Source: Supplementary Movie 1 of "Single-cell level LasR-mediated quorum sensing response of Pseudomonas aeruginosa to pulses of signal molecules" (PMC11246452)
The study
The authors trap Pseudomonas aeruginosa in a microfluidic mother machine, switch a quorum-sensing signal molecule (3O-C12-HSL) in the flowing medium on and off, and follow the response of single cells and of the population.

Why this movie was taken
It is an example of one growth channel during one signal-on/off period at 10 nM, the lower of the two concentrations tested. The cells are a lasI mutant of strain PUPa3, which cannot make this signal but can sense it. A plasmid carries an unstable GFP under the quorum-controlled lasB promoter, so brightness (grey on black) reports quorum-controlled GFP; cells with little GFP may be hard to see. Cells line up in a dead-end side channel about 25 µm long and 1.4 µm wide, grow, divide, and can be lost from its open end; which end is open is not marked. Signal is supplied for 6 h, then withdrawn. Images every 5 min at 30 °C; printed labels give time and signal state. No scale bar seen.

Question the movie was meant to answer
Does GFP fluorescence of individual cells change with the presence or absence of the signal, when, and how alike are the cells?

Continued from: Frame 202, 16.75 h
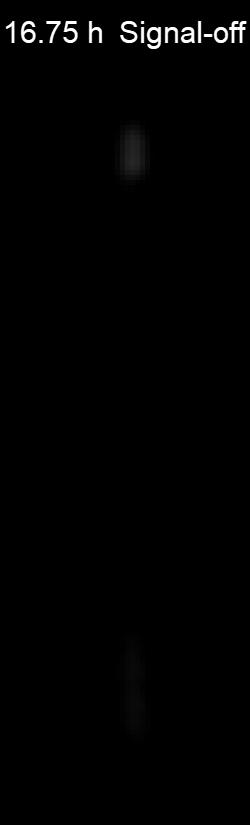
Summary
These *P. aeruginosa* cells cannot make 3O-C12-HSL, so the signal in the medium sets how much active LasR drives the lasB promoter. Unstable GFP then reflects synthesis against proteolysis and growth dilution. GFP is barely detectable and flat until about 0.33 h, then rises in every visible cell. The closed-end cell reaches half its plateau by about 1.5 h and levels off by about 3.2 h, other cells by 4–4.7 h. The plateau lasts until signal withdrawal at 6 h. Cells keep dividing, and daughters usually share their mother's GFP level.

After withdrawal, output persists. Growing lineages add GFP until about 6.8 h; their GFP per cell then falls, and the channel average halves by about 8.5 h. Summed GFP within the followed inner lineages does not fall, so the fading is mainly dilution, while residual synthesis roughly replaces what proteolysis removes until about 10 h. By 12.92 h most cells are near the detection limit, and by 16.75 h the brightest dim ones have probably reached a floor somewhat above their starting level. The closed-end cell stops growing at about 10.3 h and stays brighter. Repeated losses at the mouth (3.08, 5.25, 7.33–7.58 h) keep changing which lineages are sampled.

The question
Largely answered for this channel. GFP in individual cells does follow the signal: flat to 0.33 h, rising from 0.42 h, bright at 3.08 and 5.17 h, dimmer at 7.58 h and nearly gone from most cells at 16.75 h. The rise takes three to four hours; the fall begins within roughly an hour of withdrawal and takes many hours. Cells that stay in view all switch on, with modest differences (3.00, 5.17 h). They are less alike during the decline, when slow-growing cells stay brighter (7.25, 16.75 h) and even sisters diverge (10.17, 16.4 h). The study's 1 µM movie shows cells well above their start by 0.33 h and no fall until after 9 h, so the delay before decline seems longer with more signal. One channel per dose, with losses and no signal-free control, cannot give population variability.

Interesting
First, the closed-end cell stops growing at about 10.3 h, loses roughly 40% of its GFP over the next two hours, then keeps the rest from about 12.3 to 16.75 h. The time course is clear, its cause is not. Proteolysis that fails as the cell loses energy, balanced low synthesis, or death with an intact envelope could each fit. A viability dye, a translation block and a constitutive reporter could separate these.

Second, after withdrawal, lineages dim about as much as they lengthen while their summed GFP holds for hours. In E. coli such unstable GFP decays by about half per hour (PMC3742191), so I think synthesis continues from signal kept in cells or device, though slower proteolysis in this strain is possible. Comparing stable with unstable GFP, varying growth rate, and washing a signal-free dye or labelled signal through the device would test it.

Third, files slide abruptly outward and sometimes back (2.6, 8.75–8.83 h), faster than growth allows. Late on, one dim cell travels alone to the closed end and returns within ten minutes while its neighbour stays (14.83, 15.75, 16.33 h), which favours motility for these trips; the group slides could still be flow or pressure. Other work reports twitching defects in lasI mutants (PMC6739362), so flagellar swimming should be tested first. Flagellum and pilus mutants, with fiducial beads and recorded pressure, would distinguish them, and phase contrast would reveal GFP-poor cells.

